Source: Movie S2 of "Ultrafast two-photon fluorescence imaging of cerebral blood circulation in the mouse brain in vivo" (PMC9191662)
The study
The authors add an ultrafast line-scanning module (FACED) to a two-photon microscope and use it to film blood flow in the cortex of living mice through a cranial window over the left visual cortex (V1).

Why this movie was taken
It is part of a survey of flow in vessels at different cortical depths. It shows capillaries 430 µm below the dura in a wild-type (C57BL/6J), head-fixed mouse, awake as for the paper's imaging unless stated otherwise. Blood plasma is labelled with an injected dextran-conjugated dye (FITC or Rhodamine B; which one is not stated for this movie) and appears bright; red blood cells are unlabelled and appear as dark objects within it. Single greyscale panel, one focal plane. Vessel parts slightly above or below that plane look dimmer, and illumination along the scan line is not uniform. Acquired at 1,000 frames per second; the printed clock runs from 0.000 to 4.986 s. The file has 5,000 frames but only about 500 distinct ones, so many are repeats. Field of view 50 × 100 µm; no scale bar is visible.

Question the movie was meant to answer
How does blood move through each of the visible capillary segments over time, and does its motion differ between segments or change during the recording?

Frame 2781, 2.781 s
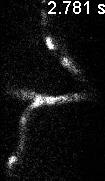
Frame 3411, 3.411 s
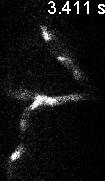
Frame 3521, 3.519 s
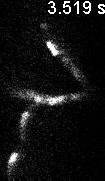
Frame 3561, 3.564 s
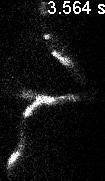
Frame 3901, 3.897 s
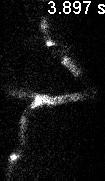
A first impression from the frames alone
One capillary repeatedly comes almost to rest for tens of milliseconds while its neighbour keeps flowing. Seen in frames (speeds from my notes): between 3.411 and 3.519 s the oblique plasma plug slows to about 0.02-0.06 mm/s, then restarts by 3.564 s with the plug behind it, so the whole file brakes and releases together. The limb keeps delivering plasma to the junction at about 0.3-0.45 mm/s. About fifteen shorter events occur, first near 0.2 s. Established: capillary stalls are usually described as lasting seconds, often with a leukocyte involved. Inference: these sub-50-ms pauses would escape slow frame rates. They suggest a fixed resistance in or upstream of this branch, such as a narrow point, a pericyte-covered segment or a junction where cells compete to enter. No obstruction is visible.

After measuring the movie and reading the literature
One narrow capillary falters while its neighbour flows
In one living mouse's brain, blood in one narrow capillary slowed to under a third of its usual speed ten times in five seconds, once almost to rest, while a neighbouring capillary kept flowing, and in a second movie of the same spot it stood still for over half a second.

Capillaries are about as wide as a red cell, so cells pass in single file and one awkward cell can hold up the queue. The first reader noticed one oblique capillary repeatedly almost stopping while its neighbour, the limb, kept flowing.

What cannot be tested here comes first: nothing is labelled except plasma, the entrance of the branch is out of view, and there is one capillary in one animal. The cause is therefore inferred.

The pixels support the observation. Decoded frames are distinct and the tissue nearly still. The oblique segment averages 0.24 mm/s and drops below one third of that ten times in five seconds, for 9-45 ms; the limb does so zero times. Only one dip, near 3.5 s, is close to rest (0.03 mm/s). Five of five artificial holds inserted in the limb were recovered. Limb speed at the oblique minima equals its overall mean, although during the quoted event the limb also ran somewhat below its mean, so the vessels are not fully independent.

In Movie S3, where the field glides over the same vessels, the narrow oblique stretch keeps one unchanging pattern for at least 0.64 s, while the limb, trackable for the first part of that time, moves at 0.27 mm/s and cells pass in the wider stretch beyond. A further feeder, mostly out of focus, probably joins where the lumen opens from about 3 to 5 um (inferred). In the main movie slow moments favour certain cell positions (p=0.022 and 0.0125 in two related tests), but the effect explains about 5% of variance, its strongest peak is not at a neck, and cell spacing prevents naming one site.

A heartbeat-like rhythm near 10.8 Hz carries 15% of oblique variance. Removing it erases about half of the slowest frames, so it contributes, but dips are not significantly locked to limb-derived phase. Competition with the horizontal vessel is not supported.

I favour a local cell-scale resistance (about 0.50) over fluctuating drive (about 0.33) or an unseen upstream junction (about 0.14).

The paper plots half a second of this capillary in Fig. 3H, where slowing is visible, and remarks on fluctuations and reversals generally. In the parts I read it does not analyse the holds or mention the S3 arrest. The nearest paper opened scores repeated stalls in a subset of capillaries but nothing shorter than 1.75 s. What is left as new is small: millisecond hesitations in one capillary, and a longer arrest of that same stretch. Whether the two are linked is untested.

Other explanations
1. Ordinary variation in driving flow plus heartbeat, no local obstacle: about 0.33. For: both segments peak near 10.8 Hz (heart rate inferred, no ECG); removing that band removes 20 of 39 sub-0.1 mm/s frames; slight shared slowing. Against: the band holds 15% of oblique variance; minima not locked to limb-derived phase (p 0.18 and 0.64; limb phase is noisy, so this is weak); S3 arrest.
2. Red-cell partition or lingering at an unseen upstream bifurcation: about 0.14. Not testable here; would not alone predict a position effect inside the segment.
3. Competition at the visible confluence with the horizontal vessel: about 0.02. Speeds correlate positively (r 0.28; 0.52 mm/s at holds against 0.57 overall), where competition predicts the opposite.
4. Artefact: under 0.01 for the main event; the authors' own 1-kHz panel shows the same flattening of streaks. Fast stretches such as 0.42-0.60 s are near the aliasing limit.
5. Passing leukocyte: no large cell identified, no label; not excluded, above all for the S3 arrest.

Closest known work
Nearest, opened in passages: PMC10495839 (Bessel two-photon stalls): most individual stalls last under 8 s, a subset of capillaries stalls repeatedly, shortest scored stall 1.75 s, and 100-1000 Hz imaging would need a speed cutoff. Left as new: 9-45 ms near-stops in one segment, and the same segment arrested for at least 0.64 s in another recording.
PMC9191662 (source, opened): plots the fluctuating kymograph and reversals elsewhere; no analysis of holds.
PMC6750893 (opened, passages): capillary velocities fluctuate; in its model red-cell distribution causes this. No near-stops located in one segment.
PMC13351919 (opened, passages): red-cell lingering at bifurcations in hamster skin muscle; different tissue and site.
PMC7693336 (opened, passages): the group's earlier fast vessel imaging; nothing on holds in the passages shown.
PMC12340613 (not opened, abstract only): brief stalls and rapid hypoxia.
Kleinfeld et al. 1998, rat capillary flow fluctuations: a lead only, not returned by search, not read; it could lower the novelty.

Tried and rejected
Heartbeat as sole cause: not supported by limb-phase tests; own-phase locking (R 0.81) is circular and discarded. First limb tracker: spurious dips near 3.62 and 4.02 s where its short window held only plasma; replaced by a full-length window. Simple time-shift null for position (p<0.01) too lenient because cells stay put when flow is slow; replaced by material-shift null. Local red-cell load: brightness does not track speed (r -0.02). Horizontal-vessel competition. The speed tracker on the arrested S3 stretch subtracts the stationary pattern, so its near-zero values are not used as evidence; the self-correlation and image strip are. S4-S6 were viewed as kymographs only, not tracked.

